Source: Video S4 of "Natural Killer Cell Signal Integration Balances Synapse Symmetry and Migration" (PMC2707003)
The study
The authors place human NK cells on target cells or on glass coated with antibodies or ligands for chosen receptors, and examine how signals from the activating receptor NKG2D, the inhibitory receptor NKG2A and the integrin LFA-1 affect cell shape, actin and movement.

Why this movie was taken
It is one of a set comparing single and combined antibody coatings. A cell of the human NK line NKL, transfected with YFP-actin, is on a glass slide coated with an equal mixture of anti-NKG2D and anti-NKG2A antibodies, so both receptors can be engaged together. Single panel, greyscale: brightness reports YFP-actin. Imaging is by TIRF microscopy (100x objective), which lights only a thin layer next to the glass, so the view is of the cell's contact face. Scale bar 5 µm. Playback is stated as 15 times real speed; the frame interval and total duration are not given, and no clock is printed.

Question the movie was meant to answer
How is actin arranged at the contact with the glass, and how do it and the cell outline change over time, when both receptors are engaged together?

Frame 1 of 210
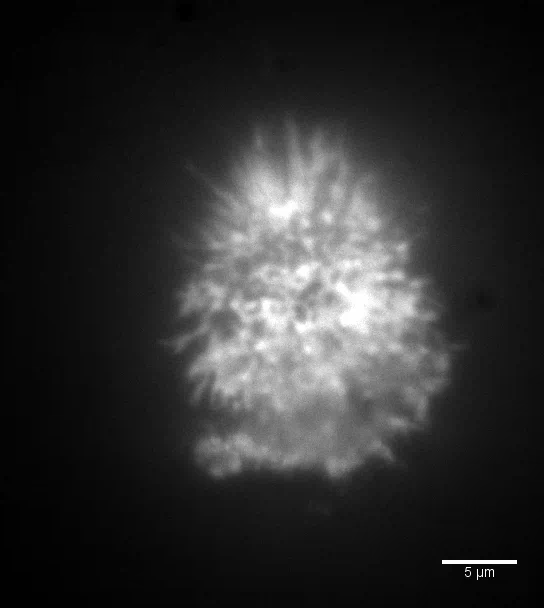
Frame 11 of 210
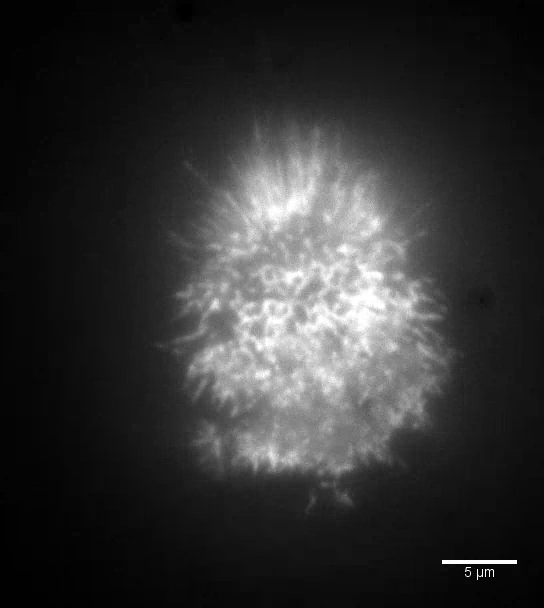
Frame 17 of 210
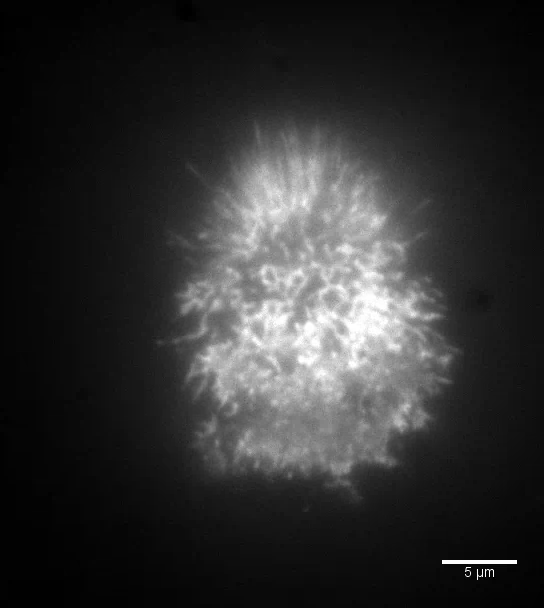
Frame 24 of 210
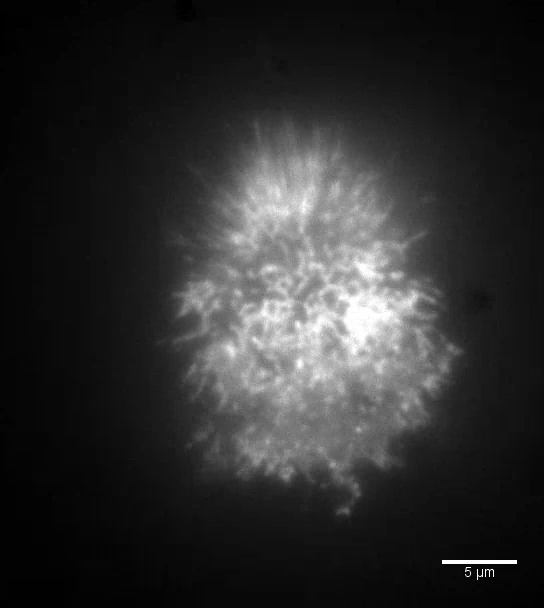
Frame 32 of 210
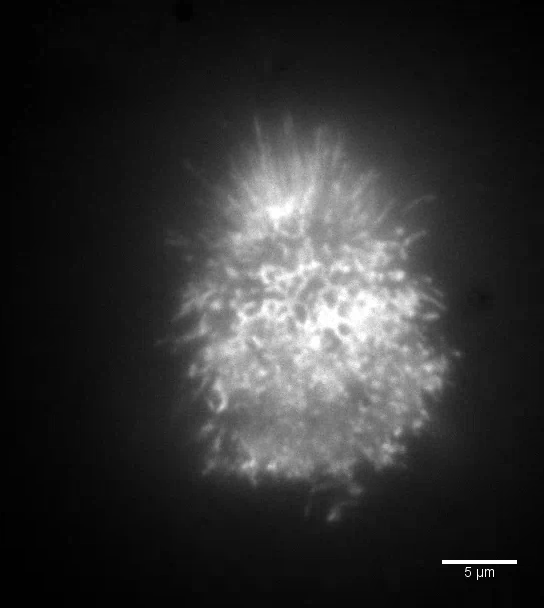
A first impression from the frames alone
Contact is persistently asymmetric, like a stalled migrating cell rather than a symmetric synapse. Seen: the NKL cell keeps one axis throughout. A low-texture sheet with a ragged, protruding rim sits at one end and fixed-tip spikes at the other. No closed peripheral ring forms, and the footprint centre ends about 1 µm toward the sheet. Known: a stable activating synapse is usually roughly radial, whereas front–rear polarity with a sheet ahead and retraction-fibre-like spikes behind is typical of crawling leukocytes. Inference: NKG2A co-engagement may spare spreading and protrusion but prevent the activating signal from becoming symmetric, leaving the cell in a motility-like state that the immobilised antibodies or the missing LFA-1 ligand keep nearly stationary. It could also be one cell's pre-existing polarity.

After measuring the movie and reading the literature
One-sided NK cell contact, cause untested
One natural killer cell touching activating and inhibitory antibodies together keeps a flowing actin sheet at one end and slow spikes at the other while hardly moving, but 5 of 7 cells on the activating antibody alone also became ragged on one side late, so this movie cannot show that the inhibitory receptor is the cause.

What cannot be tested comes first: this is 1 cell on the mixed antibody coating, filmed after it had spread, with no clock and no second movie. Whether the inhibitory receptor NKG2A causes its shape is therefore open.

The described state is real. The long axis hardly turns [1], and no bright rim forms, although the same measure registers the ring on NKG2D antibody alone [15]. Actin moves inward at the sheet end, about 0.6-1.8 µm per 60 frames in each third of the movie, and is almost still in the central mesh [16,18]. The spike end keeps its pattern longer: correlation after 40 frames is 0.54, against 0.21 in the sheet [14]. The contrast in flow is not absolute: one spike-side sector reaches 0.94, and a second method gives 0.68 against 0.52 [18,33]. The sheet is no smoother than the spikes, and the spike end retracts about 2 µm before partly recovering [14,17]. The footprint centre ends about 0.9 µm towards the sheet [15].

A lamella opposite an anchored edge, with little movement, resembles a stalled crawling cell. That is a likeness, not a mechanism. The outline is only mildly asymmetric: SD of radii about 1.3 µm, max:min about 1.6 [24], near the paper's symmetric groups and well below LFA-1 [27].

The paper's own control weakens the NKG2A explanation. In Video S1, on NKG2D antibody alone, cells form a rim and then contract. In 5 of 7 tracked cells contraction leaves one side ragged and the other smoother at both late time points, with direction stable over 2.5 min; 3 of 7 hold it for 5 min, and 2 of 7 stay even [32,39]. This is membrane dye, with hand-chosen cells, some touching. The same score does not detect the axis in the main movie [39], so I do not claim the states are identical, only that late one-sidedness can arise without NKG2A antibody.

The paper reports the missing ring for this very movie, and its main conclusion is that inhibition favours asymmetric migratory contacts [20,28]. Its symmetry data, however, come with LFA-1 engaged and omit the plain mixture [27]; its still for the mixture is small and roundish [25]. This cell, about 290-400 µm2 [24], is over twice the plotted mixture mean of about 130 [27] and may be atypical. Elsewhere, slower NK actin flow at inhibitory synapses [36] and spontaneous T-cell symmetry breaking [38] are known.

I conclude: a real polar, nearly stationary contact in 1 cell, most likely (about 50%) general polarity rather than an NKG2A effect, which remains possible. Many cells filmed from first touch, with flow mapped by sector, would decide.

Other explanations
(a) NKG2A co-engagement removes the ring and leaves a motility-like polar state, about 30%. For: no ring here [15]; paper reports the ring blocked by the mixture and symmetry broken when LFA-1 is also engaged [20,28]; the single S3 cell lacks a flow axis [18]. Against: 1 cell; outline SD about 1.3 and ratio about 1.6 lie near the published NKG2D (about 1.0; 1.6) and LFA-1+NKG2D (about 1.2; 1.7) bars, far below LFA-1 (about 2.4; 3.5) [24,27]; 5 of 7 NKG2D-only cells become one-sided [39].
(b) Post-ring contraction of a cell that escaped inhibition, about 15%. For: footprint about 290-400 µm2 by threshold [24] exceeds the plotted mixture mean (about 130) and NKG2D mean (about 240) [27]; filming does not start at first touch. Against: net area change is small and no ring stage was seen.
(c) Uneven coating or a neighbour, about 4%: untested; the visible faint neighbour enters after about frame 100, when the axis already exists.
(d) Illumination tilt or stage drift, about 1%: different motion and turnover at the two ends [14,16] cannot come from illumination, and the static mesh argues against drift.

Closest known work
Nearest, PMC2707003 (opened): same movie; reports no ring and the inhibition-to-asymmetry framework. Left as new: one-ended actin flow in one stationary cell, and late one-sided raggedness in 5 of 7 NKG2D-only cells, neither described in the passages read. PMC9367451 (opened): NK retrograde flow, fast at activating and slow at inhibitory synapses; different line and receptors, no persistent one-ended axis in the passages read. PMC7049817 (opened): T cells keep a symmetric synapse about 10 min then polarise, without an added inhibitory ligand; different cell, integrin may be required. PMC5775504 and PMC2538587: search abstracts only, not opened.

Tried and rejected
Brightness dipole as polarity score: near zero, unstable late [13,15]. Block-matching flow in S2 failed (undefined or outward values) [18]; kymographs show outward-moving streaks in all 8 directions, weak in one, so symmetric inflow in that control is not shown [33]. Flow dipole size alone is not specific to this movie: S5 0.18-1.04 and S6 0.17-0.46 against 0.35-0.51 here; only its steady direction distinguishes it [18]. S1 axis ratios rejected because segmentation merged cells [19]. The S1 raggedness score fails to pick the axis in the main movie [39]. Speck y position unreliable [14]. S7/S8 and the original SHP-1/actin-flow paper cited by PMC9367451 were not examined.

